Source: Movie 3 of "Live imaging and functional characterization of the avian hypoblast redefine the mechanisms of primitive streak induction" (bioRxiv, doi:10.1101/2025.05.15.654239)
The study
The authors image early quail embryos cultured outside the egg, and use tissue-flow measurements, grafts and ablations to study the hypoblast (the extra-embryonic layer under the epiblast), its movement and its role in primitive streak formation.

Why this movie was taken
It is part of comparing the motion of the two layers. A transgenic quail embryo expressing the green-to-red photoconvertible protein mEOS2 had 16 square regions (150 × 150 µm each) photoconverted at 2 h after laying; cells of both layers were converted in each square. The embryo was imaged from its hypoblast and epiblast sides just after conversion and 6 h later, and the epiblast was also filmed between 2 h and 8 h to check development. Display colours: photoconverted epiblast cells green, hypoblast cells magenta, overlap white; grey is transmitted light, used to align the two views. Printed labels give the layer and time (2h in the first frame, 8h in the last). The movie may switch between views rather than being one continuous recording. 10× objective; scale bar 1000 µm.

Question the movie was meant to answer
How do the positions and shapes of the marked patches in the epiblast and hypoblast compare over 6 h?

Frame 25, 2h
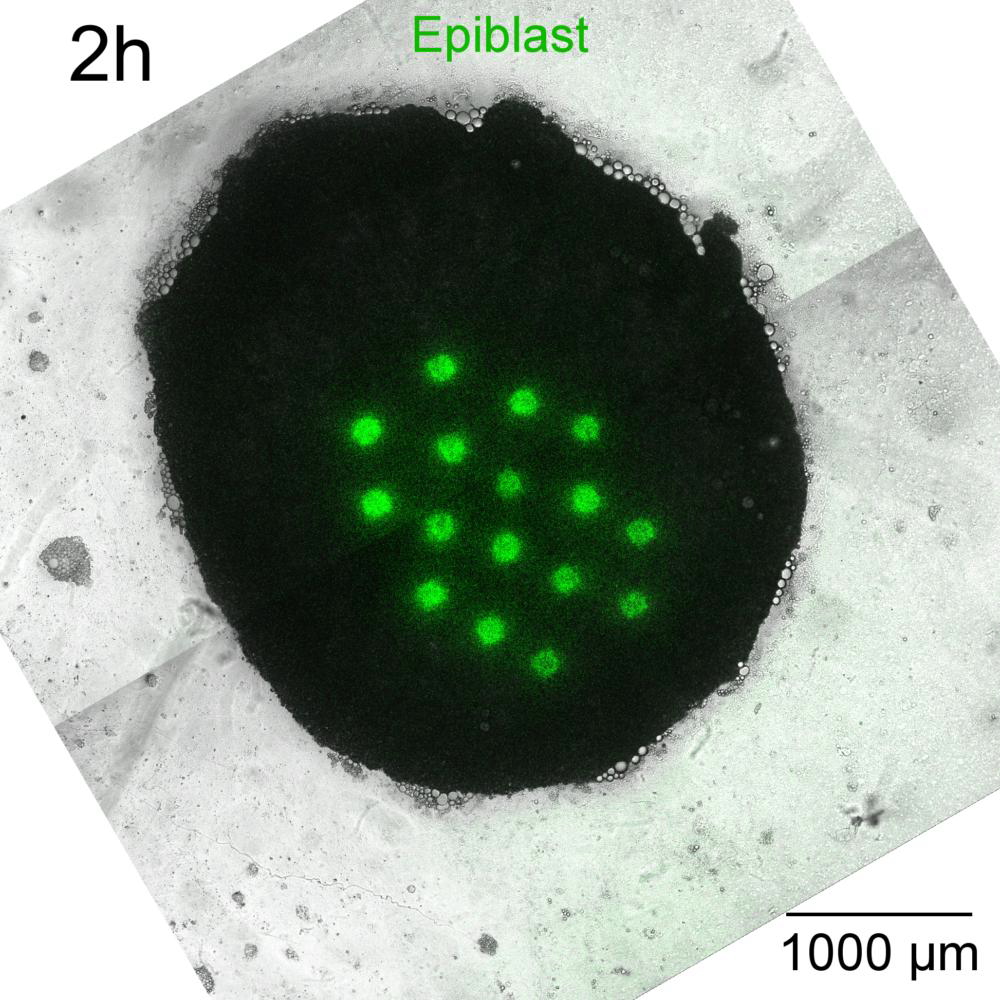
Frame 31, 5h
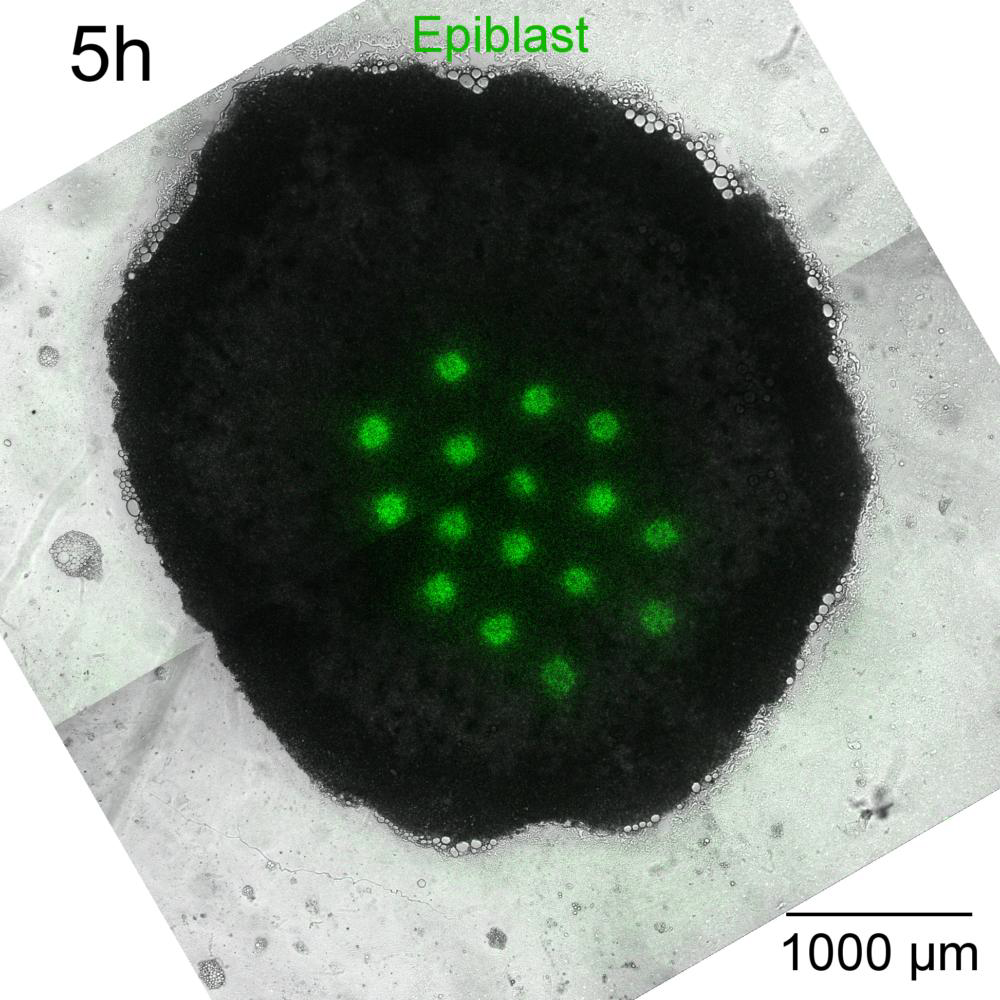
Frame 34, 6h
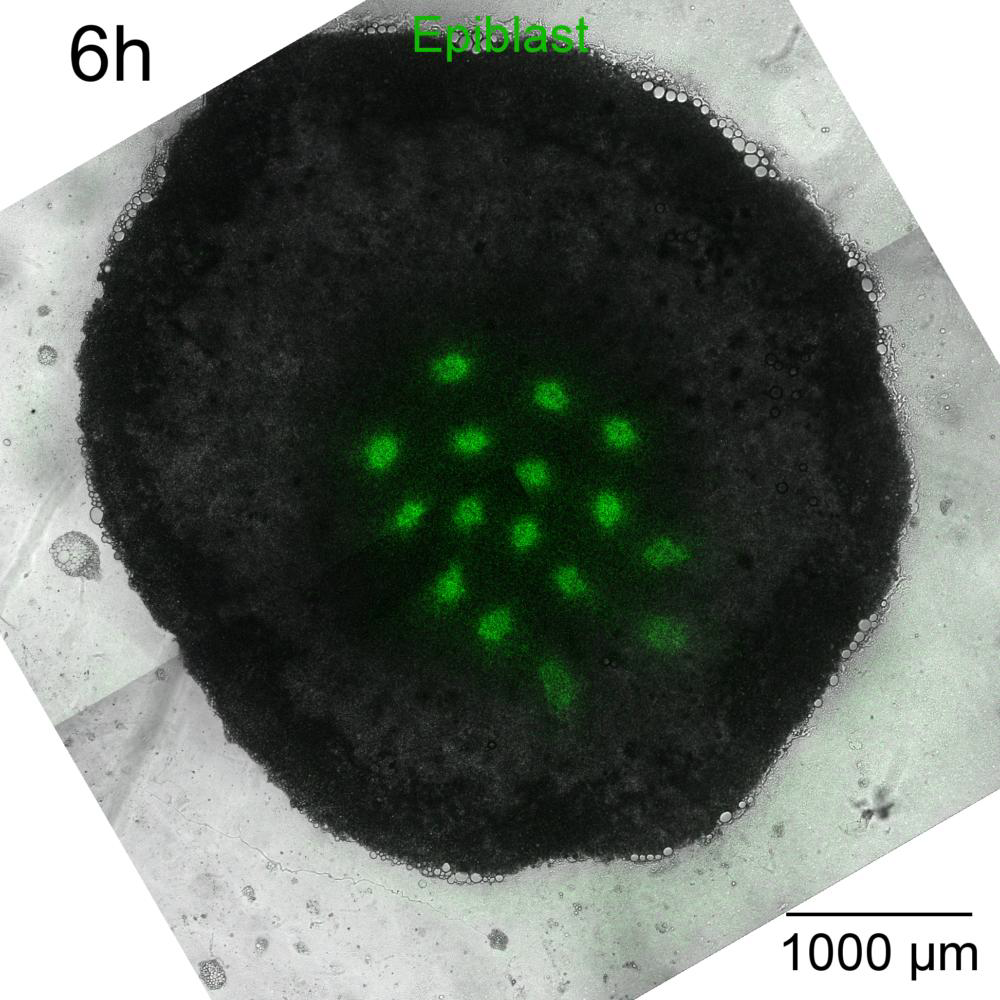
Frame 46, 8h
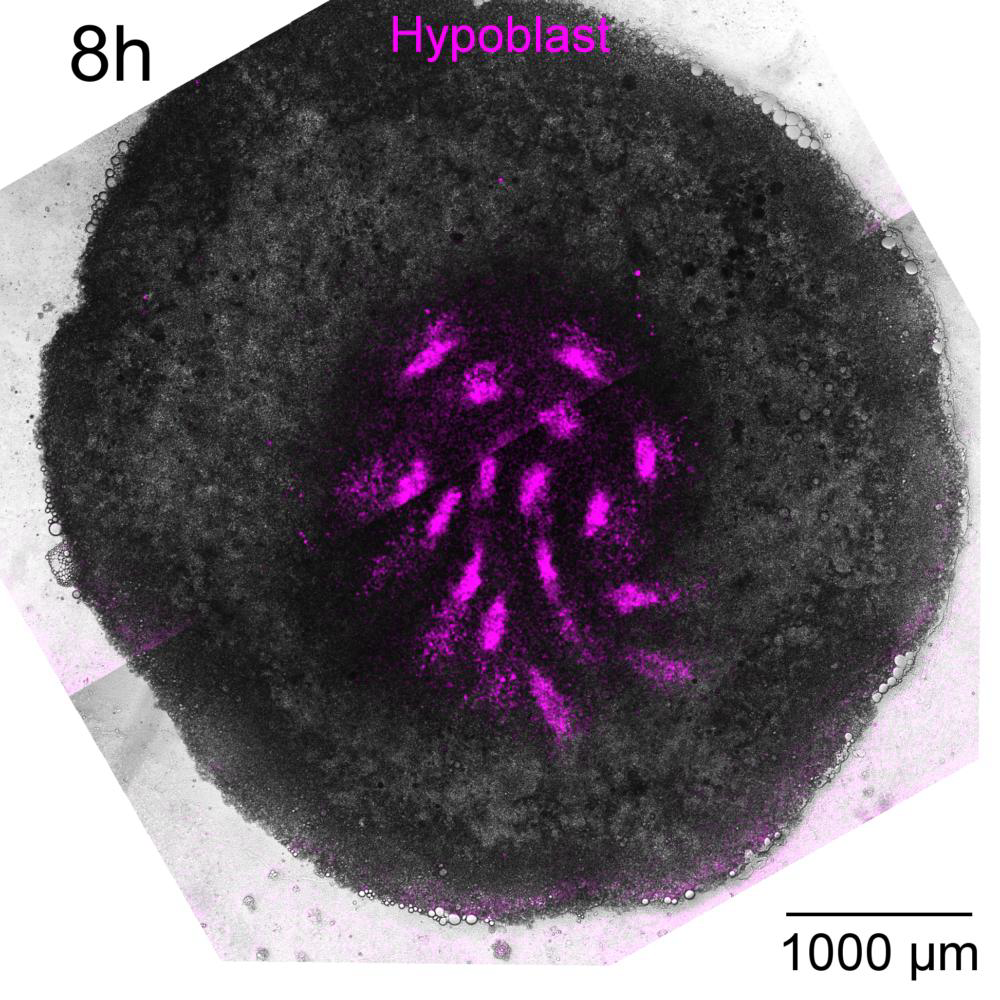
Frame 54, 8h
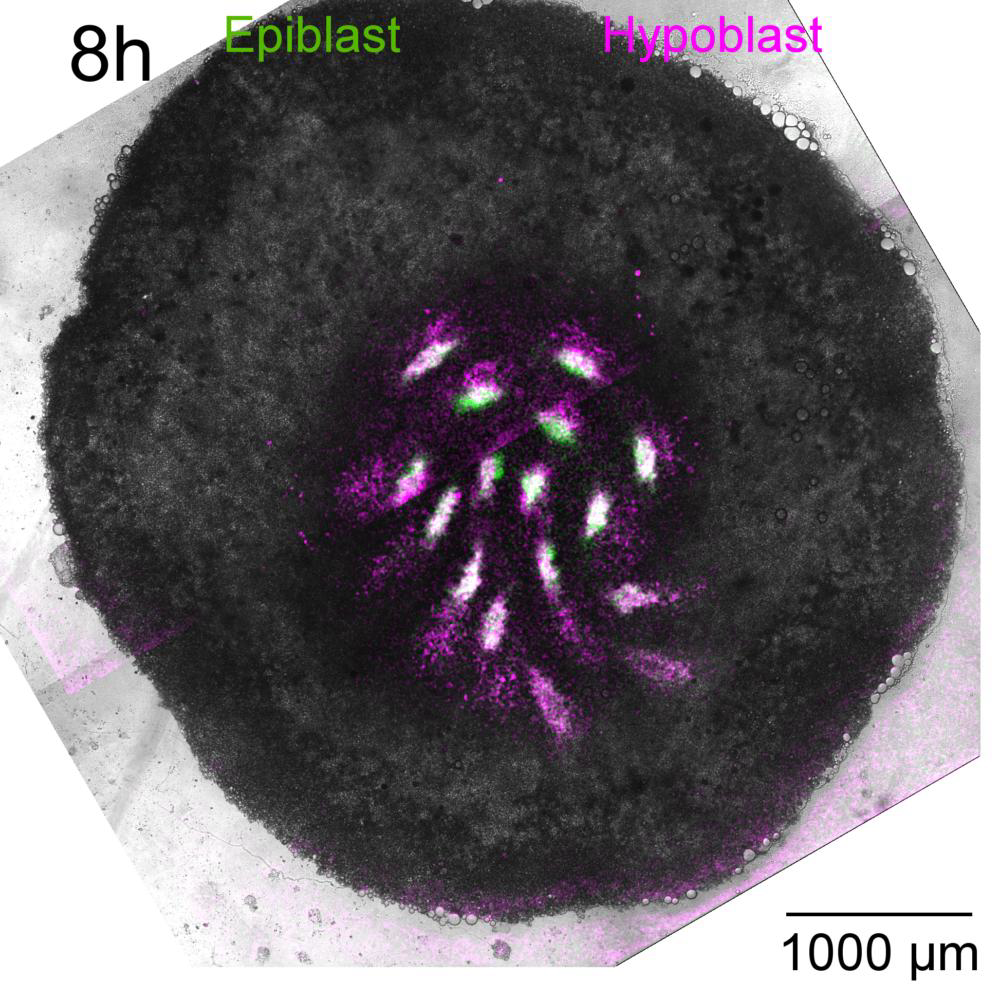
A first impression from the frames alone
Hypoblast clouds stay discrete and streak-like, displaced outward, as if a shared rotational flow were added to hypoblast expansion. Seen: at 8 h many hypoblast clouds are not a uniform haze. They form separate streaks lying roughly parallel to the neighbouring elongated epiblast mark, but offset away from the centre of the grid (ahead in front, outward or rearward behind). Inference: random scattering would blur each mark in all directions, so the offset looks directional and collective. One economical model is that the hypoblast feels the epiblast's rotation but adds its own outward expansion and does not follow the epiblast's area loss at the posterior midline. Slip would then be a predictable field centred on one point, rather than general loose coupling. Clouds are assigned to cores by proximity, so the field is provisional.

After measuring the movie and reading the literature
Lower-layer cells end up outside upper-layer marks
In one quail embryo, six hours after matching squares were marked in both layers, 10 of 11 clumps of lower-layer cells lay outward of the nearest upper-layer mark, which fits the paper's own conclusion that the lower layer is carried by the upper one and also spreads by itself.

What is missing comes first. No cell tracks link a hypoblast cloud to its square, only one photoconverted embryo is available, and the late frames are three held stills. The cause of the offset is therefore inferred.

The early quail embryo has an epiblast that forms the streak and, beneath it, a hypoblast. Movie 3 marks both layers in 16 squares at 2 h and compares them at 8 h. The first reader saw hypoblast clouds displaced outward and proposed shared rotation plus expansion from one centre.

The outward bias is there. With epiblast cores and a tile seam masked, 10 of 11 hand-kept clouds lie outward of their paired core (mean cosine 0.71, median 230 um; p<0.001 against random clouds re-paired the same way). With automatic peaks the bias holds at p<=0.05 in 37 of 41 overlapping settings; it fades when faint peaks are counted (14 of 24, p=0.15). A cruder centroid test was weak (9 of 15 marks, p=0.20).

The stronger details fail. The expansion coefficient is significant in only 14 of 41 settings, with radial R2 0.02-0.33, and a constant outward step fits better than a radial field. Clouds are not generally parallel to the marks: mean angle 45 degrees, which is chance; only posterior flank clouds stream along them. Lag alone is rejected, since 5 of 11 clouds lead, but partial following plus expansion stays open. A rigid misalignment explains 3-6%.

The explanation is already the paper's. Fig. 2A shows this embryo with its clouds. The text reports more dispersed hypoblast cells, difference flow that is mostly area expansion, and passive rotation plus modest intrinsic expansion, supported by a filter experiment. Fig. S2 shows the hypoblast-only expansion by 12 h. The paper does not measure the offset square by square.

One result speaks against expansion as the cause at this time. In Movie 4, 157 tracked hypoblast dots move slightly inward relative to the epiblast by 8 h (k=-0.04; median 70 um) and outward only by 12 h (k=+0.07). Early dispersal of loose cells is thus a serious rival. The visible clouds are also a biased sample, since cells over the cores cannot be seen; those cores may be epiblast light, which is untested.

Verdict: a real outward bias in one embryo, weaker geometry than claimed, and an explanation already in the source. Searches found no closer paper.

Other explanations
1) Dispersal of loose hypoblast cells before the sheet forms, plus seeing only off-core cells: the text says hypoblast cells were more dispersed; Movie 4 shows no net expansion by 8 h; against it, an outward bias beyond random directions in 37 of 41 settings. About 30%. 2) Pure lag behind the epiblast: mean lag cosine 0.03-0.07, R2 0.03-0.04; 5 of 11 clouds lead (-0.34 to -0.97), so rejected alone. Lag plus radial gives R2 0.34 (Hungarian) and 0.80 (by eye, the best AICc there), so partial following plus expansion remains open. 3) Misalignment of two views taken from opposite sides: a rigid shift gives R2 0.03-0.06, and bright-core offsets range from near zero to about 90 um and differ in direction. Global shift rejected; local stitching or handling error not excluded. 4) Scatter or focus: clouds are granular, and off-core haze in the epiblast view correlates with them (Spearman 0.62), so the same cells probably show through. 5) Bright magenta cores largely epiblast light seen through the hypoblast: inference, core overlap IoU 0.33-0.86; not tested.

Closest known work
Nearest: the source preprint 10.1101/2025.05.15.654239 (opened) gives the same model, rotation passed from the epiblast plus intrinsic hypoblast expansion, from chimeras and a filter rather than photoconverted clouds. What is left as new is only the per-square measurement in one embryo and its timing mismatch with Movie 4. PMC11087055 (opened, passages): epiblast polonaise flow in chick; no two-layer slip in the passages read. PMC7511600 (opened, passages): review of epiblast vortices and co-moving matrix; no hypoblast expansion measurement in the passages read. PMC10699781 (abstract in search only): model of epiblast flows. No closer paper in searches.

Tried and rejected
Haze-centroid dipole in nearest-core regions: open outer regions create false outwardness; against an isotropic halo the excess was weak (9 of 15, p=0.20). Assignment-free scaling of the core grid on cloud density: broad optimum (0.129-0.135 at k 0.35-0.45, 0.107 at k=0), no verdict. Dating the clouds in live epiblast frames 25-37: haze too faint by eye. Rg of Movie 4 dots dropped because dots merge; a first tracker found only 25 dots and was replaced by one with 157, which still follows merged dots by nearest match. First six rows of a check are the printed label, ignored. Cannot be run on this file: hypoblast-only tracks from 2 to 8 h, and separate labels per layer.

